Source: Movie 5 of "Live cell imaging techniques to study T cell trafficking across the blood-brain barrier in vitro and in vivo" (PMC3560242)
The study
The authors describe live imaging of T cells meeting the blood-brain barrier, in a flow chamber and in living mice, and test the part played by α4-integrins using blocking antibodies.

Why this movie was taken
It illustrates the in vivo counting step after T cell infusion. An anaesthetised C57BL/6 mouse with experimental autoimmune encephalomyelitis (EAE, a multiple sclerosis model) has a window over the cervical spinal cord. Activated OT-I CD8+ T cells (4 million), labelled with CellTracker green, were infused through the carotid artery. Epifluorescence video is shown in grey; labelled T cells are bright. TRITC-dextran, a plasma marker, is seen under a different filter. After a title card, the whole window is shown (4x objective) 10 min after infusion, then several fields are scanned (10x). Any antibody pre-treatment is not stated. A clock and date are printed; the clock's zero is not stated. No scale bar is mentioned.

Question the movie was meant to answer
Where are labelled T cells found across the window at this time, how many are there, and do they move?

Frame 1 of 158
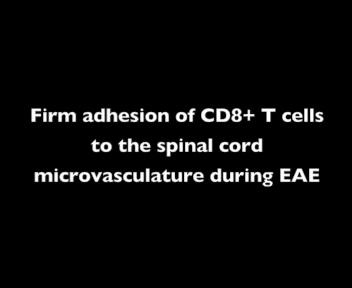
The system is the blood-spinal cord barrier of a mouse with EAE, challenged by circulating activated CD8+ T cells. Its endothelial cells are sealed by tight junctions, and in healthy cord they capture few leukocytes. In EAE, inflamed endothelium is known from other work to raise adhesion molecules such as VCAM-1 and ICAM-1, mainly in postcapillary venules. A T cell arriving in flow is first slowed by brief tethers or rolling; chemokine signals then activate its integrins, α4β1 binding VCAM-1 and LFA-1 binding ICAM-1, and it arrests against shear. An arrested cell may crawl and cross the wall, usually over a longer period than this early survey.

OT-I cells recognise an ovalbumin peptide, so without that antigen their arrest would probably reflect activation state and inflamed endothelium rather than recognition of myelin. Ten minutes after carotid infusion, most unbound cells should have been carried through the cord, so CellTracker-labelled cells that hold their place would be candidates for firm adhesion, although cells plugged in capillaries could look the same.

No tissue is visible yet: the title card names firm adhesion to the cord microvasculature, which is the authors' interpretation, and the cells' number, location and movement remain to be seen.

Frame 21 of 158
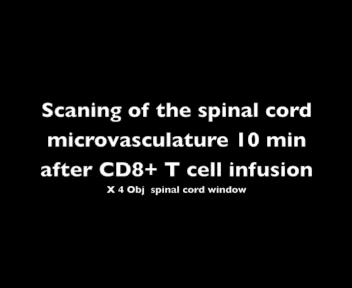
The cord itself is still unseen, so this interval shows nothing new about the T cells; a second card only sets the stage, a scan of the cord microvasculature 10 min after infusion, starting with the whole window at 4x.

That time point matters because capture and arrest on inflamed endothelium take seconds to minutes in other work, whereas crossing the wall usually takes longer. Most labelled cells retained in the window at 10 min are therefore probably still inside vessels, held on the luminal surface or lodged in capillaries. The scan will catch the outcome of arrest rather than the first tethers and rolling, which would have occurred as the infused cells first passed through. At this low power, the overview can show how retained cells are spread across the cord, but probably not their shape, slow crawling or which side of the endothelium they occupy.

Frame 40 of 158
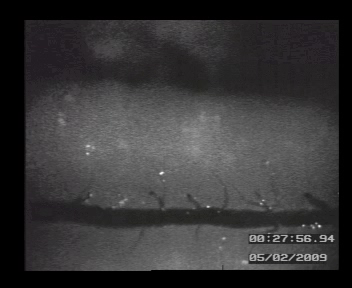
The inflamed cord has retained only a small share of the 4 million infused CD8+ T cells: roughly two to three dozen CellTracker-bright cells or tight groups are visible in the window. They are unevenly spread, with many beside the large longitudinal vessel, probably the dorsal midline vein, and around the small branches joining it. Blood absorbs light, so the vessels stand out dark against the tissue's diffuse signal.

This pattern fits capture in the venules draining into the vein, where shear is modest and, in other EAE work, endothelial VCAM-1 and ICAM-1 are raised. Several cells sit in groups, which could mean local patches of activated endothelium or cells held up in the same narrow vessel. Others lie away from any visible vessel, probably in capillaries or venules too fine to resolve here, so they need not have left the blood. Cells deep within or beneath the vein could be hidden by its blood. This single view cannot show whether the cells are stationary.

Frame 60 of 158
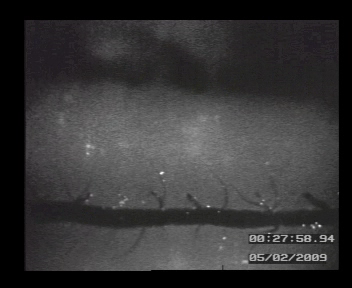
The labelled T cells are holding their places against blood flow: over the 2 seconds on the printed clock, the pairs and clusters beside the presumed dorsal vein and its branches keep the same spacing relative to the vessels. Cells carried freely in venular blood would have left their positions, and rolling cells would probably have moved several cell diameters, so this supports arrest. Integrin-mediated adhesion is the likely cause, but cells wedged in capillaries would look just as still, and crawling at micrometres per minute would be undetectable here.

The retained cells also lie at different depths. As focus was shifted briefly, cells on the cord's flank sharpened while those beside the vein blurred, then the reverse; these brightness changes are not cells arriving or detaching. My earlier count of two to three dozen therefore covered one focal plane and probably underestimates the cells retained in the window, consistent with a curved cord carrying vessels at several levels.

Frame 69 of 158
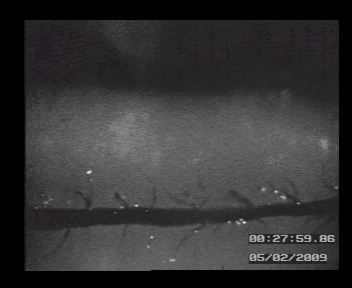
The T cell arrest seen so far extends along the neighbouring stretch of cord, so retention is not confined to one vessel segment. As the survey moves along the cord, a further row of at least four CellTracker-bright cells comes into view beside a venous branch, the last close to where it meets the presumed dorsal vein. They were already there rather than newly captured. A diffuse bright patch on the flank is probably a group of cells below focus.

The familiar cells, including the one near a branch tip and the cluster across the vein, stay beside the same vessels for another 0.9 seconds on the clock; their brief streaking is stage motion, not rolling. One pair beside a branch dims, but that branch blurs too, so detachment need not be inferred.

Repeated grouping near venous junctions probably reflects shared adhesive endothelium or slower local flow, although neither was measured, and capillary plugging remains possible for cells away from visible vessels.

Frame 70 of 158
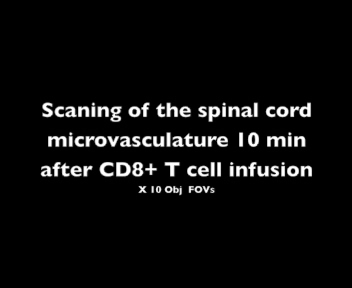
The T cells and cord are out of view behind a card announcing 10x fields from the same 10 min survey, so this interval gives no new evidence that cells attached, moved or let go. What stands from the overview is that CellTracker-labelled cells held their places for a few seconds, often in groups beside the presumed dorsal vein and its branches.

The closer view bears on how they are held. An activated T cell, roughly 10 µm across, is wider than most capillaries, so a plugged cell would probably be elongated and fill its vessel, whereas an integrin-arrested cell should sit at the margin of a wider venule with blood still passing. The 10x fields may separate groups into single cells and place them against vessel edges, but epifluorescence will probably not show which side of the endothelium they occupy.

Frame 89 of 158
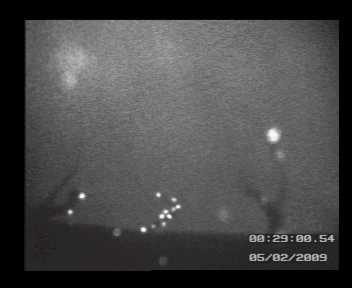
The T cells seen in the overview are still at the same sites about a minute later: the very bright cell, the group beside the vein and the pair by a tributary keep the same arrangement to within roughly a cell diameter. That rules out rolling, although slow crawling could still hide in this margin.

At closer range the group proves to be about ten separate CellTracker-labelled cells in an irregular, possibly forked file leading away from the edge of the presumed dorsal vein. The file probably traces a small venule draining into it, although no dark vessel is visible there. Where two cells sit side by side, the vessel is either wider than one cell or divided. The focused cells look compact and roundish rather than elongated, which favours integrin-mediated arrest in venules over capillary plugging, but epifluorescence blur could hide modest stretching.

Retention is selective: much of the cord between vessels has no focused cells. Faint discs at and over the vein are probably cells out of focus, in its lumen or in another layer. The broad glow far out on the flank lies where the overview resolved a tight trio, so it is probably those cells blurred by the cord's curvature. The large bright spot beyond another tributary may likewise be a defocused cell or a tight group.

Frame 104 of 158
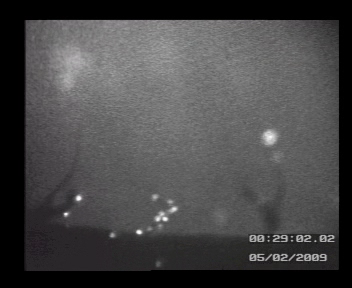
The T cells stay arrested for another 1.5 seconds on the clock: the roughly ten-cell file keeps its spacing, and no cell visibly rolls along it or leaves. Vein edge, tributaries and cells all jog together along the cord and pass in and out of focus, four times at intervals of about 0.4 seconds. That rhythm, near 140 per minute, fits breathing and is too slow for a mouse's heartbeat.

Each breath sorts the cells by depth. The faint discs at and over the presumed dorsal vein tighten into cell-sized spots as the file blurs, so they are retained cells in another layer. The one over the vein holds its position, and because blood absorbs light it is probably on the vein's near wall or in overlying meninges. The large flank spot and its neighbour behave oppositely, blurring along with the file and tributary as those discs sharpen, which fits the cord curving away. The spot may still be one cell or several, and so short an interval cannot show slow crawling.

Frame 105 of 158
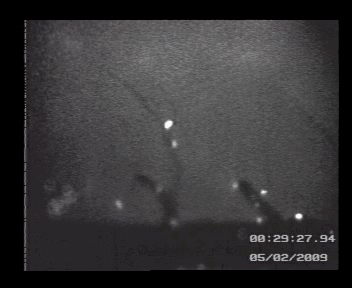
The T cells have now held on for about 26 seconds since the last field: the forked tributary and its cells are recognisable after the field moved along the cord. The large bright spot and its neighbour keep nearly the same spacing from each other and from the fork, and the ten-cell file is still there, now defocused. The infusion recording of this experiment (Movie 4) shows the same fork, and three cells held on and beside it at clock 17:10 occupy the same sites here, within about half a cell diameter. They have probably been arrested for over 12 minutes without net crawling. The neighbour of the bright cell is absent there, so it was captured later.

Not every cell need be so fixed. The cell between file and fork lies about four cell diameters, toward the vein, from where one was held at 17:10; it may have crawled, or one cell may have left and another arrested.

In focus, the large spot is one compact, slightly oval body, probably a single cell, and with its neighbour it lies along a fine venule feeding the fork.

About five CellTracker-labelled cells sit along or near the next tributary, several at the margins of its dark blood column. That fits integrin-mediated adhesion to venular walls better than plugging, although small overlapping vessels remain possible.

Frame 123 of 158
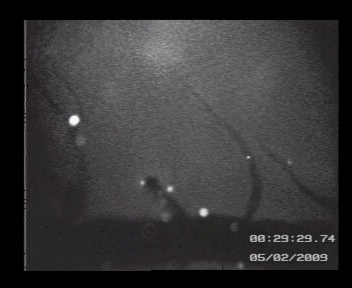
The T cells remain arrested for another 1.8 seconds. With each breath the file beside the vein comes into focus, and its separate cells reappear in the same forked arrangement as about half a minute earlier. The very bright cell with its neighbour and the cells around the next tributary then move as one with their vessels when the field shifts along the cord, keeping their spacing. None visibly rolled or detached; slow crawling would be missed within this interval.

Retention differs between neighbouring venules. Two newly viewed tributaries show long dark blood columns, but only one small bright spot at the edge of one and a fainter spot beside the other. Both are smaller than most of the other labelled cells, so they may be sharply focused, weakly labelled cells or cell fragments. The sparse capture could reflect uneven endothelial activation, faster flow or fewer delivered cells, none measured here.

A faint ring over the presumed dorsal vein tightens into a compact spot on the same breaths as the file, every 0.4 to 0.5 seconds, and blurs again without leaving. It is therefore probably another retained cell at a similar depth, on the vein's near wall or in overlying meninges.

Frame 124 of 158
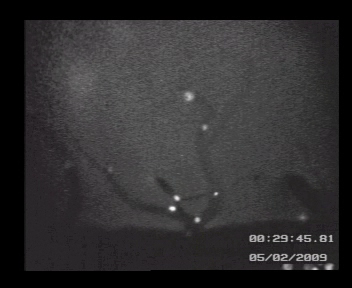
The T cells are again concentrated where venules converge: at least four compact CellTracker-labelled cells lie around the confluence of several tributaries just before the presumed dorsal vein. Two flank one dark blood column, one sits at the far end of a thin connecting vessel, and one is close to the outlet. Blood remains visible beside them, which favours adhesion to venular walls over plugging. The paired cells and the outlet cell match a small group in the overview at this same confluence, so they have probably been held for nearly two minutes. Slower or disturbed flow at the junction, or locally activated endothelium, could promote capture, but neither was measured.

The clock has advanced 16 seconds, and the two sparsely occupied tributaries are recognisable at the edge of the new field. Their small spots are still beside them, supporting stable retention, though not settling whether they are whole cells. One of these tributaries feeds this cell-rich confluence, so retention varies even along connected vessels.

Two more labelled bodies follow a faint venule farther out; the larger, mottled one was a compact spot in the overview when the flank was in focus, so it is probably one defocused cell. Others lie across the vein. None was seen arriving.

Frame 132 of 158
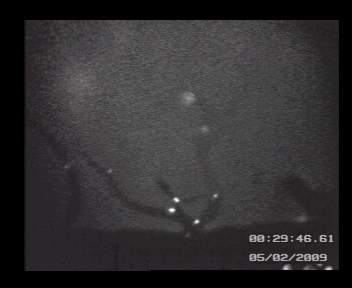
The T cells at the venous confluence remain firmly arrested for another 0.8 seconds. Even after the whole field blurs and refocuses within a few tenths of a second, probably through breathing or another cord movement, the two beside the blood column, the one near the outlet and the one on the connecting vessel return to the same places.

In sharper focus, the two paired cells are slightly oval, roughly along their venules. This could reflect flattening and polarising on the endothelium under flow, but motion or video blur could also stretch them. Blood is still visible beside them, so plugging remains less likely.

The small spot on the sparse tributary stays clearly smaller even when it and the confluence cells are sharp together, making a fragment or weakly labelled small cell more likely. The two farther-out spots widen as the confluence sharpens, placing them at another depth; the larger becomes a smooth disc, so its mottling does not require several cells.

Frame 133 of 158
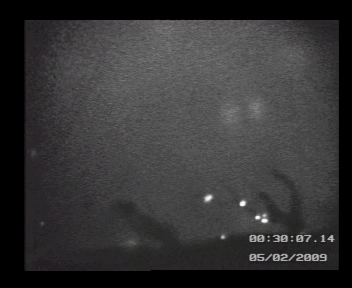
The T cells show the same uneven, stable retention farther along the cord. The clock has advanced about 20 seconds and the field has moved, but the broad tributary is recognisable with its diffuse spot still beside it. Two spots at the field's edge match the cell on the connecting vessel and one of the farther-out cells, both where the shift predicts.

Beyond the broad tributary, about five CellTracker-labelled cells form a line, ending in a tight trio beside a forked tributary. They are the row seen at the end of the overview, still in the same arrangement to within about a cell diameter some two minutes later. T cells crawling in inflamed cord vessels typically cover 8 to 15 µm a minute (PMC5387098), or two to three cell diameters in that time, so these cells are probably arrested rather than crawling steadily.

They probably follow a fine venule draining into the fork, of which only a faint trace is visible. The compact bodies favour adhesion, but with little blood visible around them, plugging is harder to exclude here. The slightly oval outermost cell could be polarised or two overlapping cells.

Another cell sits at the presumed dorsal vein's edge, and two diffuse patches are probably cells at another depth. None was seen being captured.

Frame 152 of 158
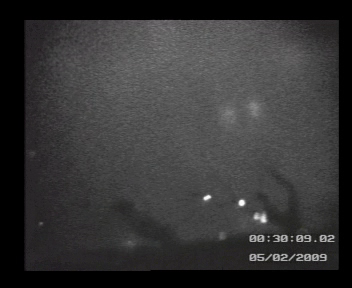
The T cells beside the forked tributary stay arrested for another 1.9 seconds on the clock: the line of about five keeps its spacing and none rolls or leaves, though crawling would be missed.

A focus swing shows that the line slopes through depth. The trio and the cell at the presumed dorsal vein's edge sharpen while the outermost cell blurs, then the reverse, as expected where the cord curves away. A spot near the fork's outlet follows the vein-edge cell, so it is probably another retained cell. A faint dark trace reaches the second cell in sharper focus, supporting a fine vessel there.

In its own plane the outermost cell is clearly elongated, almost two-lobed, while its neighbour is round, so motion blur cannot explain the shape. It could be two touching cells, one polarised on endothelium, or one squeezed into a capillary; this weakens my suggestion that compact bodies favour adhesion for the whole line.

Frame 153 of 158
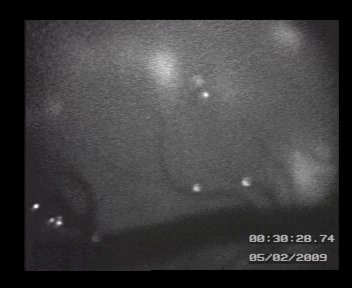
The T cells beside the forked tributary have stayed arrested for a further 20 seconds. The field has moved along the cord, yet the round cell, the trio and the spot near the fork's outlet keep the same spacing from each other and from the fork. They also match the end of the overview two and a half minutes earlier to within about half a cell diameter. That argues against rolling and steady crawling, and supports the outlet spot being a retained cell.

On the next stretch, capture is sparser. Two compact CellTracker-labelled cells lie along a thin, curving venule that turns to run beside the presumed dorsal vein; the one nearer the fork was already there at the edge of the overview. The venule's dark trace is scarcely as wide as the cells, so wall adhesion and lodging are hard to separate here. Their uneven, crescent-like brightness could reflect shape, but slight defocus could produce it too. A small focused cell and a dimmer neighbour sit farther out on the flank.

Three broad glows look too large for single cells at modest defocus. The largest is the diffuse flank patch of the overview, and an earlier glow coincided with a resolved trio, so a deep group of cells is plausible; tissue autofluorescence or released dye also remain possible, and none can be counted as cells.

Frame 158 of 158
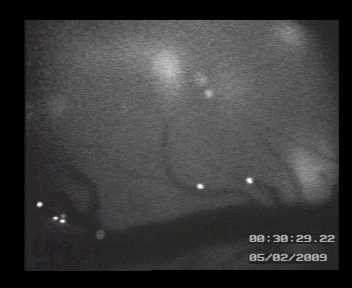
The T cells stay arrested to the end of the survey: over the last 0.5 seconds the two cells along the curving venule, the trio and the outlet cell shift together with their vessels, and none rolls or detaches.

As focus passes through the venule, its two cells tighten from crescents into compact bodies, so the crescents were defocus. Both then flatten briefly in the same direction and recover, which is motion or focus blur, probably from a breath, and cautions against reading slight ovalness elsewhere as polarisation. The venule's dark trace now appears to run along one side of both cells, modestly favouring wall adhesion over lodging. The outlet spot briefly tightens to a compact point as the flank cells blur, supporting a retained cell at another depth.

The broad glows never resolve into cells. Across the survey, retention is patchy and stable, consistent with integrin-mediated arrest. Comparison with the overview makes steady crawling unlikely for the cells that could be matched, but short excursions, wall crossing and α4-integrin's role remain untested here.

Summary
In EAE, inflamed spinal cord endothelium is known from other work to raise adhesion molecules that let activated T cells arrest through integrins. The infusion recording of this experiment (Movie 4, clock 16:58 to 17:10) shows labelled cells streaming past a few held ones; this survey, 11 to 13.5 minutes later, shows no flowing cells in about 9 seconds of footage. Every labelled cell was in place when first seen, and none visibly arrived, rolled or detached. In the overview (clock about 27:57 to 27:59.9), two to three dozen CellTracker-bright cells or tight groups sat mainly beside the presumed dorsal vein and its tributaries. Closer views (about 29:00 to 30:29) resolved one group into a file of about ten cells and found cells beside blood columns, around a venous confluence (29:46) and in a line ending in a trio (30:07), while neighbouring venules held few. These arrangements match the overview, one to two and a half minutes earlier. Integrin-mediated arrest is the likeliest explanation, but capillary plugging remains possible for some cells. Changes in brightness and shape mostly followed focus and a 0.4-second rhythm of cord motion, probably breathing.

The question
The movie answers this largely. Location is clear at the scale of vessels: cells are patchy, concentrated beside the vein, its tributaries and their junctions, with others on the flank (frames 40, 69, 105, 132, 158). Number is approximate: two to three dozen cells or groups in one overview focal plane, probably an underestimate because groups merge and cells lie at several depths. Fields overlap, so their counts cannot be added. Movement is answered for flow and rolling: cells kept their places within clips, across 16–26 second gaps and between the overview and each closer field. For the best-matched cells, net shift was less than about one cell diameter over two minutes or more (frames 69, 139, 158), so steady crawling at the 8–15 µm a minute reported in inflamed cord (PMC5387098) is unlikely. Three cells at the forked tributary match sites held at 17:10 in Movie 4, suggesting arrest for over 12 minutes. Brief or very slow crawling, the side of the endothelium and α4-integrin's role are not answered.

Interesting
Capture differs between connected venules: several cells surround the confluence, yet a tributary feeding it holds only one small spot (frames 124–132). Local endothelial activation or slower, disturbed flow could explain this. I am confident of the pattern in these fields, but unsure of the cause. VCAM-1 and ICAM-1 staining with flow mapping, repeated in several mice, would test it.

One cell near the fork may have relocated. At 17:10 in Movie 4 a held cell lay about four cell diameters from the one at 29:28 (frame 105), while three cells at the fork had not shifted. It may have crawled toward the vein, or been lost and replaced. The difference in position is clear, the cell's identity is not. Continuous two-photon tracking from infusion to 12 minutes would decide.

Some bright bodies stay smaller than other cells even when both are sharp (frame 132). They could be fragments left by T cells, or small, weakly labelled cells. Confidence is low to moderate. Two-photon imaging with a nuclear label and a viability marker would distinguish them.

Several retained cells over or at the vein's edge focus at a different depth from their neighbours (frames 104, 123, 158). They may be adhering to the vein's near wall or to meningeal vessels, a possible second capture site. The depth difference is fairly certain, the compartment is not. Two-photon stacks with labelled endothelium and meningeal collagen would place them.

